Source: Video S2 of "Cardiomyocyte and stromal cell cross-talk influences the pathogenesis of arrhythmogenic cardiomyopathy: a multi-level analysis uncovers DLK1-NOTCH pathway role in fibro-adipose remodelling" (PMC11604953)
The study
The authors co-culture human iPSC-derived cardiomyocytes (85%) with primary human cardiac mesenchymal stromal cells (15%) to study arrhythmogenic cardiomyopathy (ACM). Each cell type is either healthy control (HC) or carries the PKP2 mutation c.2013delC (ACM), giving four combinations.

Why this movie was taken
It is one of four movies (S1-4) cited for the contractility analysis. It shows one co-cultured monolayer at day 10, a single grey panel that appears to be unlabelled transmitted light, with no fluorescent marker. The caption is only "Video S2", so which cell combination it shows is unsure. Recordings used a 40X air objective at about 37 °C in Tyrode's solution, at 100 frames per second for 20 s, after 20 s of electrical stimulation. Monolayers were recorded spontaneously or paced at 0.5, 1 or 2 Hz; the condition here is not stated. No clock or scale bar is visible; playback speed is unsure. Motion was measured with MUSCLEMOTION software. The paper does not identify individual structures in this field.

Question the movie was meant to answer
What is the pattern of contraction and relaxation of this monolayer over time?

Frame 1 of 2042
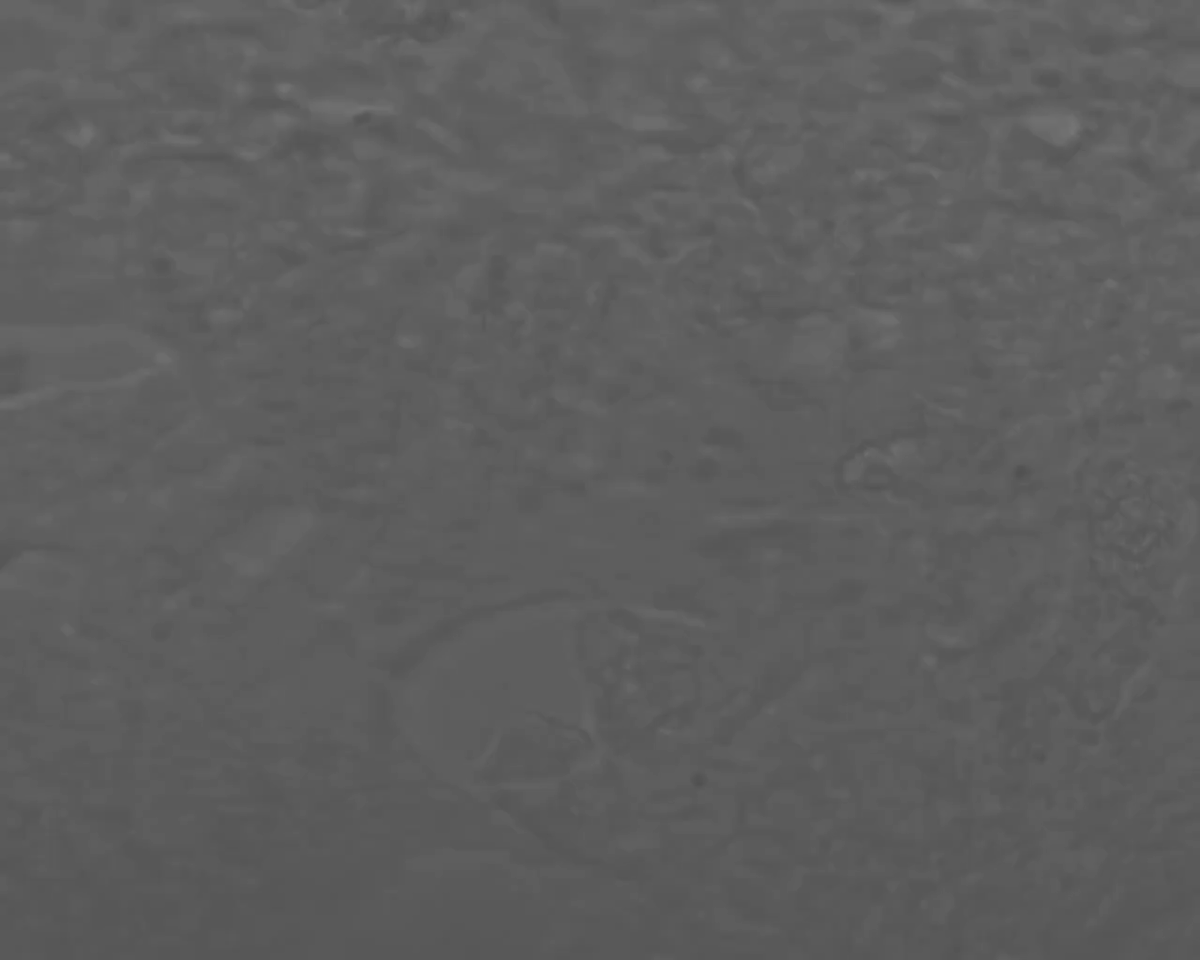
This is a living sheet of human heart cells, about 85% iPSC-derived cardiomyocytes and 15% cardiac stromal cells, ten days into co-culture. In such sheets, an action potential opens L-type calcium channels, the sarcoplasmic reticulum releases more calcium, and sarcomeres shorten; relaxation follows as SERCA and the sodium-calcium exchanger clear it. Gap junctions pass the excitation between cells, while desmosomes and adherens junctions carry the pull. Plakophilin-2, the product of PKP2, anchors desmosomes and supports gap junctions and calcium handling, so its loss could disturb the beat. Stromal cells do not beat, but they can alter stiffness, matrix and paracrine signals. The recording tests how regularly and how completely this sheet contracts and relaxes; which genotypes it holds is not known.

The cells form a nearly continuous, granular layer, probably packed with organelles and myofibrils, though sarcomere stripes and most cell borders are not resolved in this low-contrast, unlabelled view. The layer seems to leave smooth openings, the largest rounded and partly occupied by coarse, granular material that could be a cell or a dying remnant. The edges of these openings should reveal local pulling. A single frame cannot tell whether the sheet is resting or mid-contraction, nor which cells are stromal.

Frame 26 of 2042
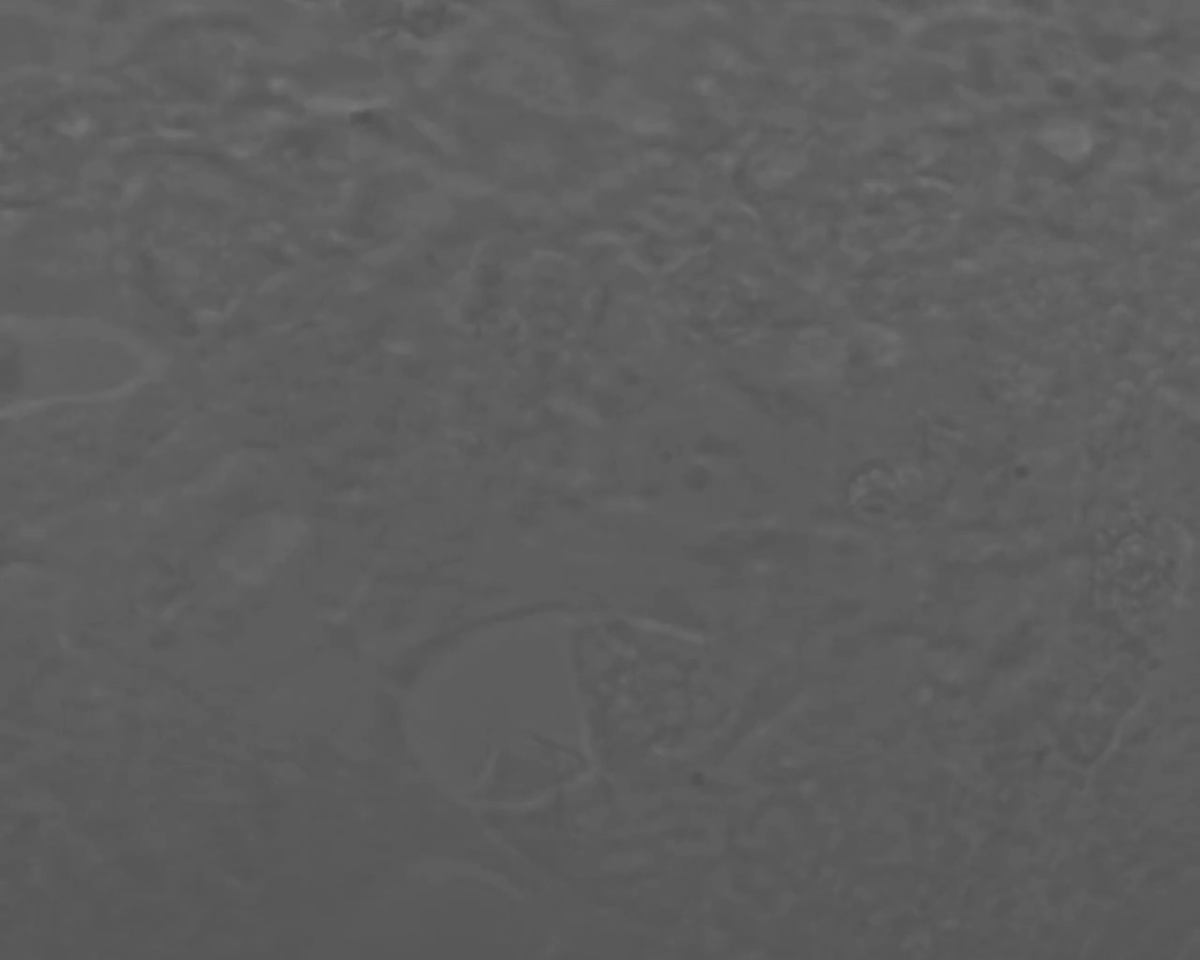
The sheet goes through one rapid phase of its beat, most likely relaxation, and then almost stops. The whole layer slides the same way, unevenly: the outer granular cell travels farthest, the inner granular cell about 60% as far, and the contents of the large rounded opening about a third as far. Most of the shift comes between about frames 5 and 21. If each frame is 10 ms, that is about 0.15 s, which fits a cardiomyocyte twitch phase and is far too fast for crawling or remodelling. The narrow opening at the opposite edge moves much less and widens slightly. Two dark specks, probably not in the sheet, stay still, so the sheet deforms rather than drifting.

The granular cells move with their neighbours, so they are mechanically linked, but some may be carried passively. The imaged sheet also gains roughly 3% in area as it slides, which is what cells lengthening again would do, as calcium is cleared and stretched elastic structures recoil. Tension from cells beyond the field could spread it in the same way, so another beat is needed to confirm the resting position.

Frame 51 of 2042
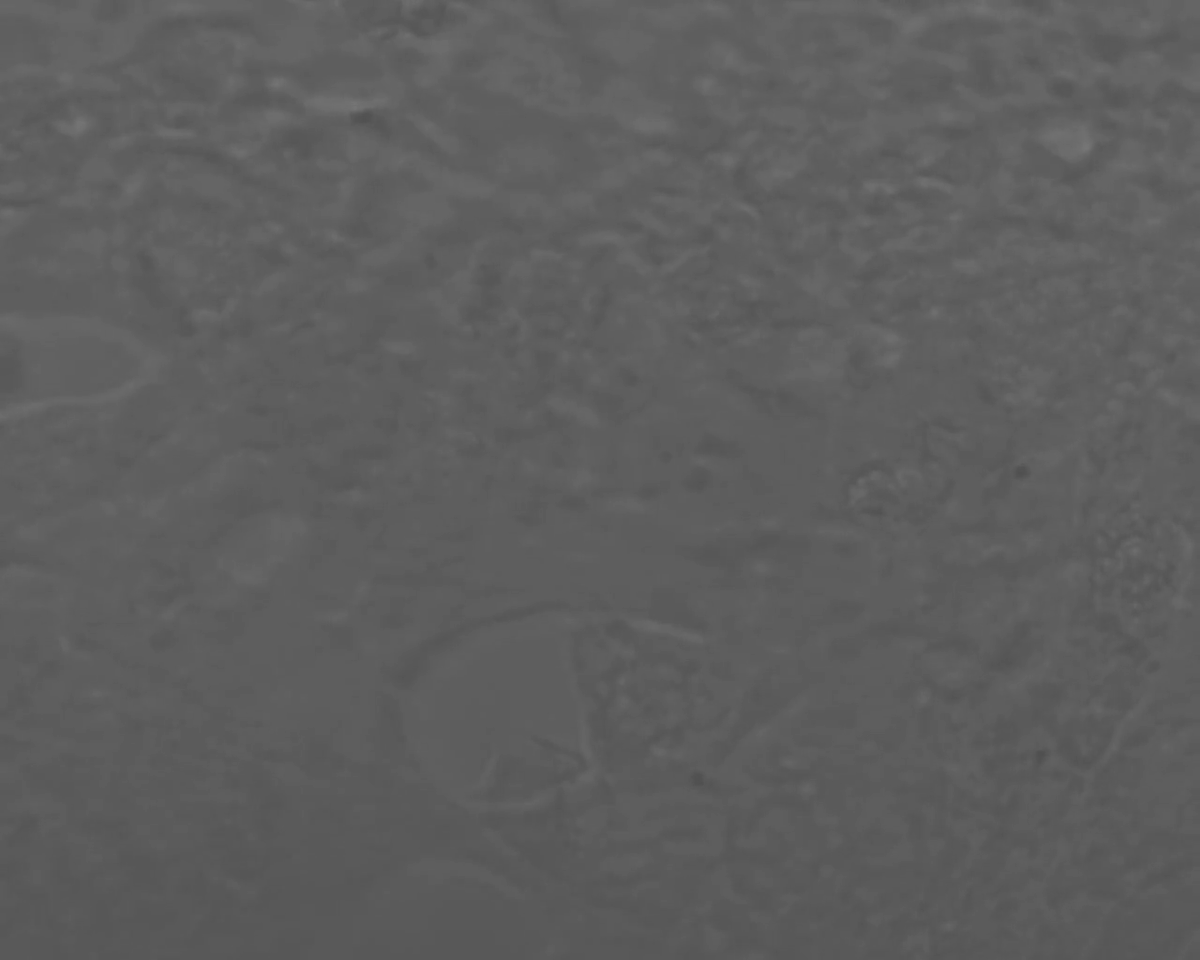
The sheet settles and then stays almost still, most likely because its cardiomyocytes are resting between beats. The granular cells first creep the last few per cent of the way in the direction of the fast slide, ever more slowly, and hold from about frame 41. The rim of the large rounded opening and the tip of the narrow one also keep their places, with no new pull. At 10 ms per frame, this quiet stretch lasts about 250 ms.

This strengthens the earlier reading that the fast slide was relaxation. A decelerating tail into a steady position is what cells do as the last calcium is cleared and elastic structures recoil, whereas a twitch usually passes through its peak without holding it, since force starts to fall as calcium is removed. A long-held contraction is less likely, but only the next beat can exclude it. The lack of small aftercontractions suggests that cytosolic calcium is low and steady, although calcium is not measured here and weak local activity could go unseen at this contrast.

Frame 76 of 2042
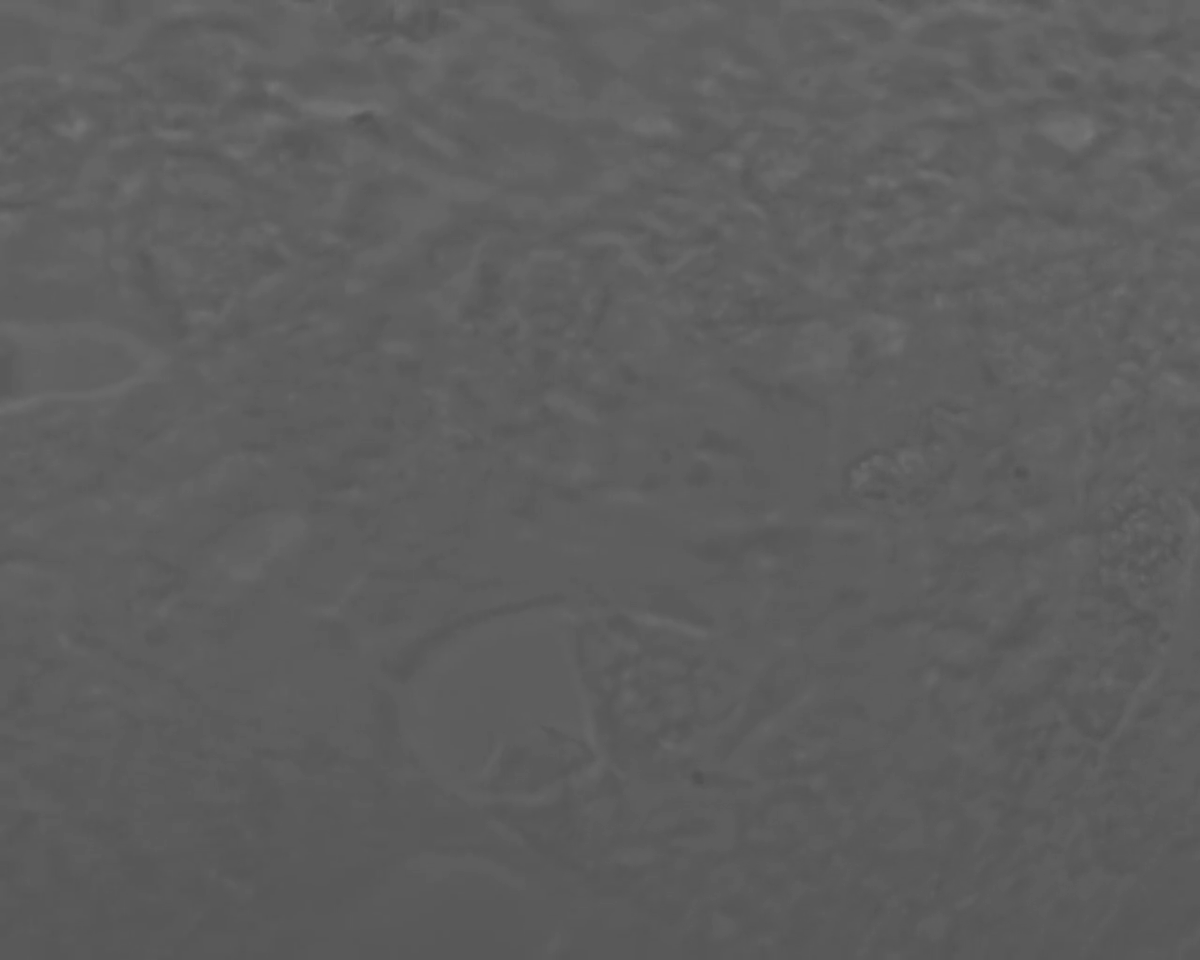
The cardiomyocytes begin a new contraction, most likely because an action potential has ended the pause and calcium is again switching on the sarcomeres. The sheet holds still until about frame 67. The granular cells then slide back the way they came, slightly by frame 69, clearly by frame 73, and at frame 76 they have covered more than half of their earlier travel, while a nearby dark speck stays in place. The narrow opening at the opposite edge, which widened before, now begins to narrow. The sudden start from stillness, after a slow settling, strongly supports the earlier reading of relaxation followed by rest, which lasted roughly 0.45 s at 10 ms per frame.

The outer granular cell again travels farther than the inner one, so the pull is uneven. The layer between the granular cells and the narrow opening, and the region on the far side of it from the large opening, are starting to lose area, so cells within the field are probably shortening themselves, while some granular cells may simply be towed. The part around the large opening is slightly stretched at first. Stimulus and calcium are unseen, so a paced beat cannot be told from a spontaneous one, and the peak is not yet evident.

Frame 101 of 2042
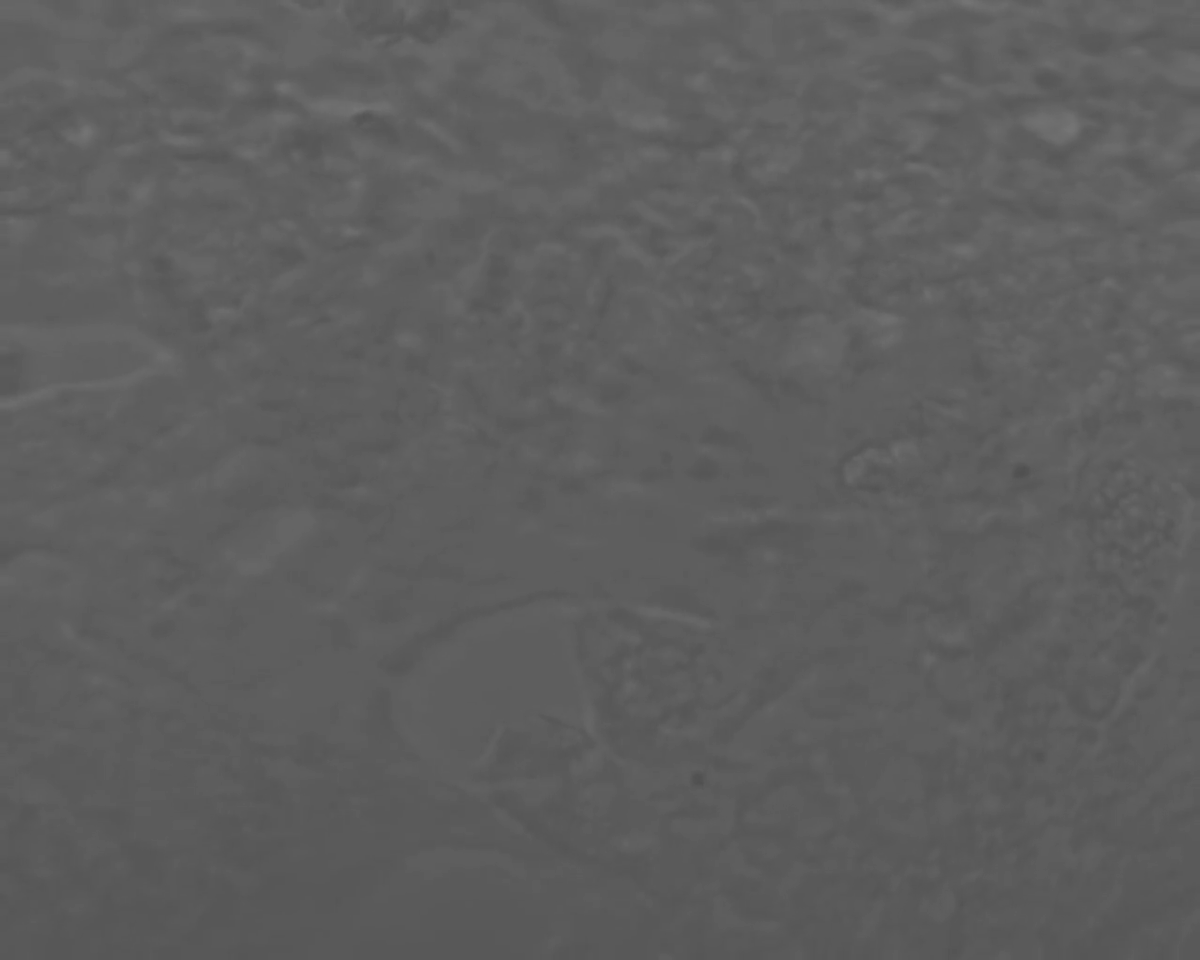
The cardiomyocytes keep shortening through most of this interval and reach their peak near frame 95, so frame 101 catches the sheet just past its greatest contraction. The granular cells continue in the direction they took at frame 76, covering about 90% of the excursion by frame 83 and slowing to a stop around frames 93-97; by frame 101 they have barely begun to return. The slowing is expected as calcium removal by SERCA and the sodium-calcium exchanger begins to balance sarcomere activation. From the start near frame 68, shortening takes roughly 0.25 to 0.3 s at 10 ms per frame.

The field as a whole loses about 3% of its area by the peak, and about 5 to 6% in its more active regions, which is direct support for contraction. The neighbours of the narrow opening are drawn inward, toward the middle of the sheet, so that opening lengthens and tapers. They are still moving inward at frame 101 although the granular cells have stopped, so neighbouring regions reach their peaks at slightly different times. Some of them may be pulled by stronger cells rather than shortening on their own.

The excursion of the granular cells returns the sheet to almost the arrangement of frame 1, so the recording probably opened at about this phase of the previous beat, roughly 1 s earlier.

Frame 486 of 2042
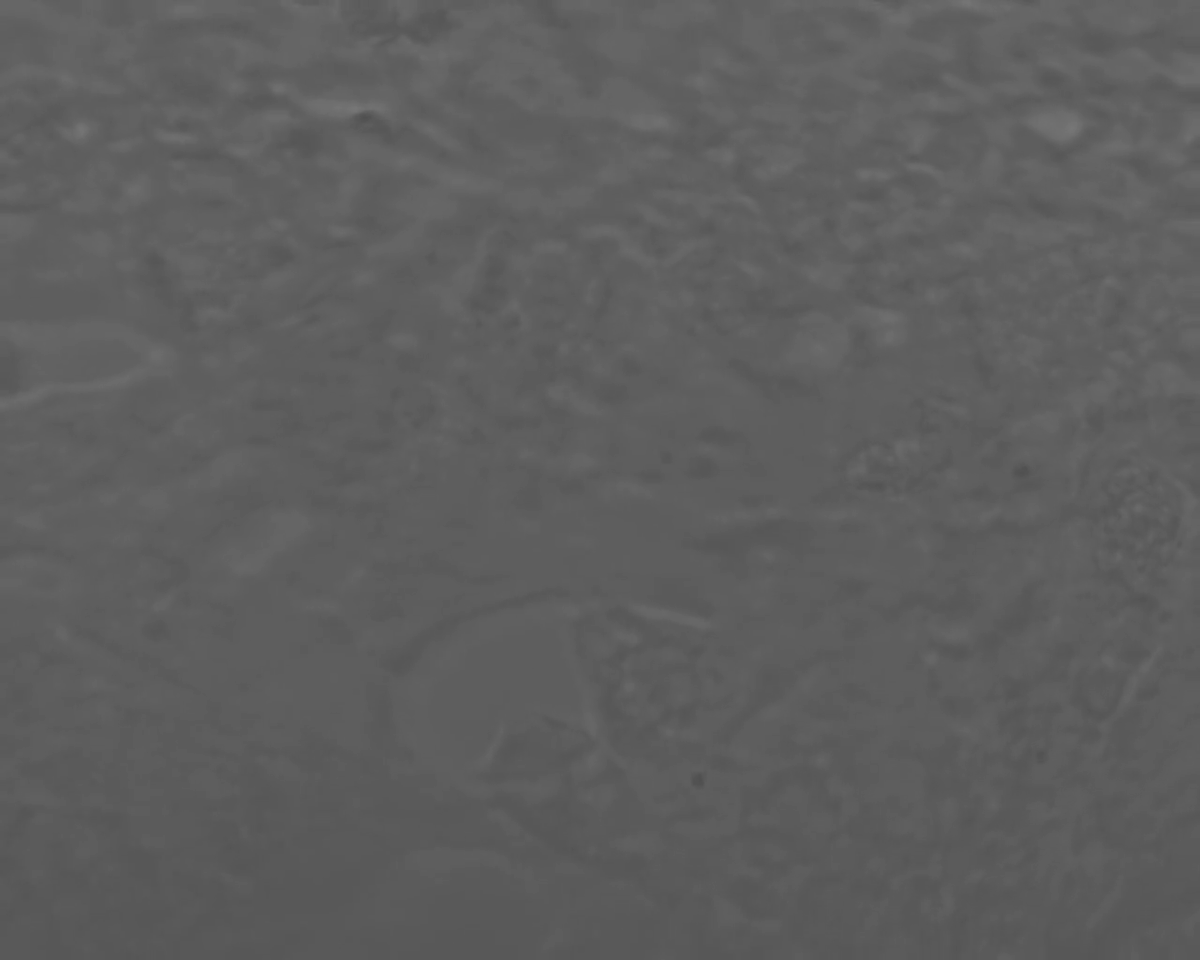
The sheet has gone on beating regularly for almost 4 s and is again caught close to peak contraction. New contractions start near frames 168, 268, 368 and 467, each about 0.995 s after the last at 10 ms per frame. That spacing varies by only a few milliseconds, which fits 1 Hz pacing better than a free-running focus, although a very steady focus is possible.

In the latest cycle the granular cells leave the contracted position from about frame 399, are mostly relaxed by 420, rest until about 466, and have slid back almost to their peak by 486, while the dark speck stays fixed. Shortening and the main part of relaxation each take roughly 0.2 to 0.25 s, and the rest lasts a little over 0.4 s. The field gains area on relaxation and loses it again on the return, so the long still state is diastole and the brief turn is the contraction peak.

The granular cells, large opening and narrow opening are nearly where they were at frame 101, with no tearing or lasting shortening. Cell-cell and matrix attachments are therefore holding over several pulls, although this is too short to test a desmosome defect.

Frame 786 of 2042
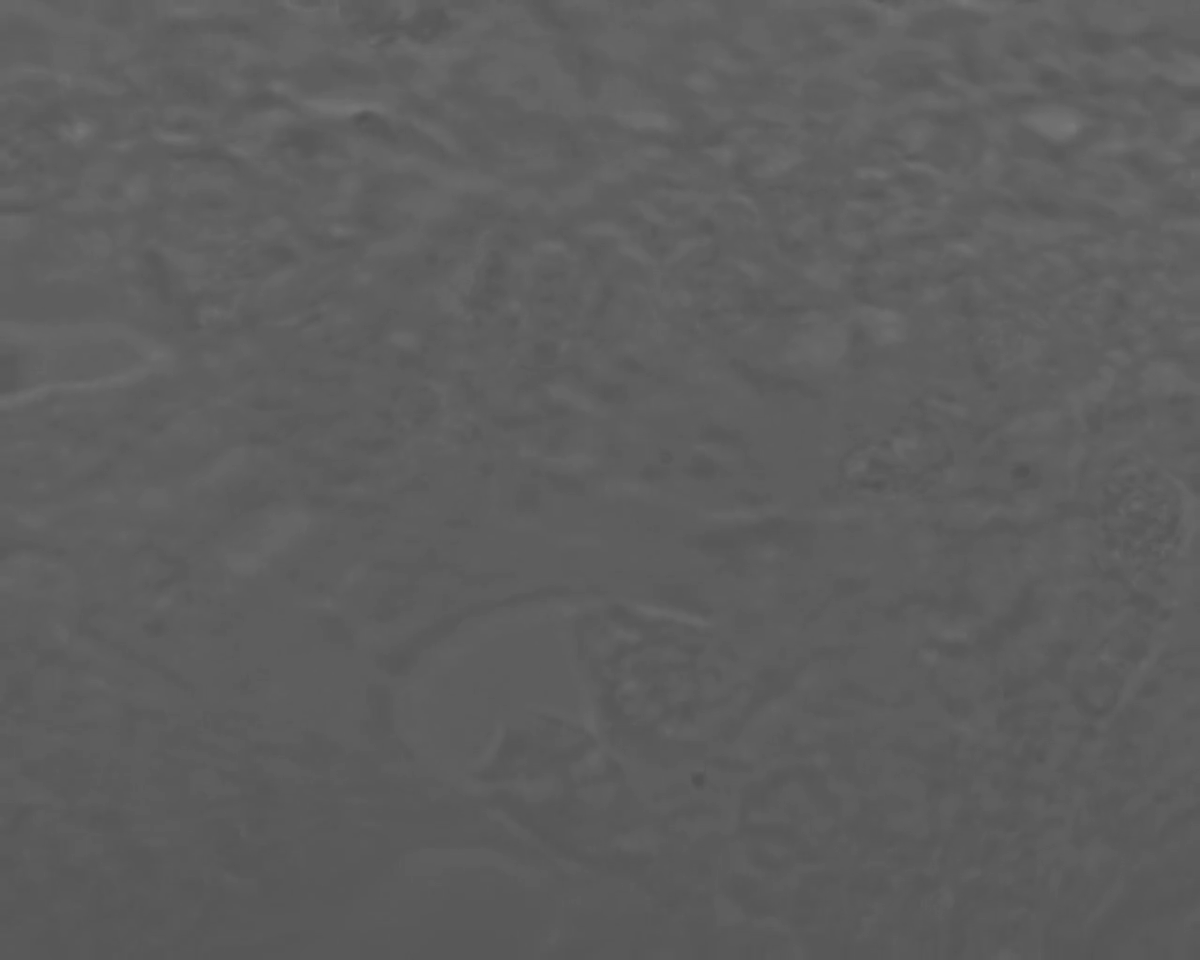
The sheet completes three more beats, starting near frames 567, 666 and 766, each about 1 s apart, and frame 786 again falls close to peak contraction. A single trigger, probably the stimulator, therefore keeps recruiting the same cells at the same moment of each cycle.

The granular cells begin to relax just before frame 700, are only about half way at 711, and are mostly back at rest by about 719, with a slow tail after that. They rest until about 765, then contract quickly and have almost reached their peak at 786. The quick start out of stillness and the decelerating end of relaxation set the phases: calcium release switches the sarcomeres on abruptly, whereas calcium removal and elastic recoil finish gradually. Diastole here lasts about 0.45 s.

The granular cells and the borders of both openings come back almost to their frame 486 positions, and the size of the excursion is unchanged, so shortening is not building up. That argues against gross failure of adhesion, but cannot reveal a subtle plakophilin-2 defect.

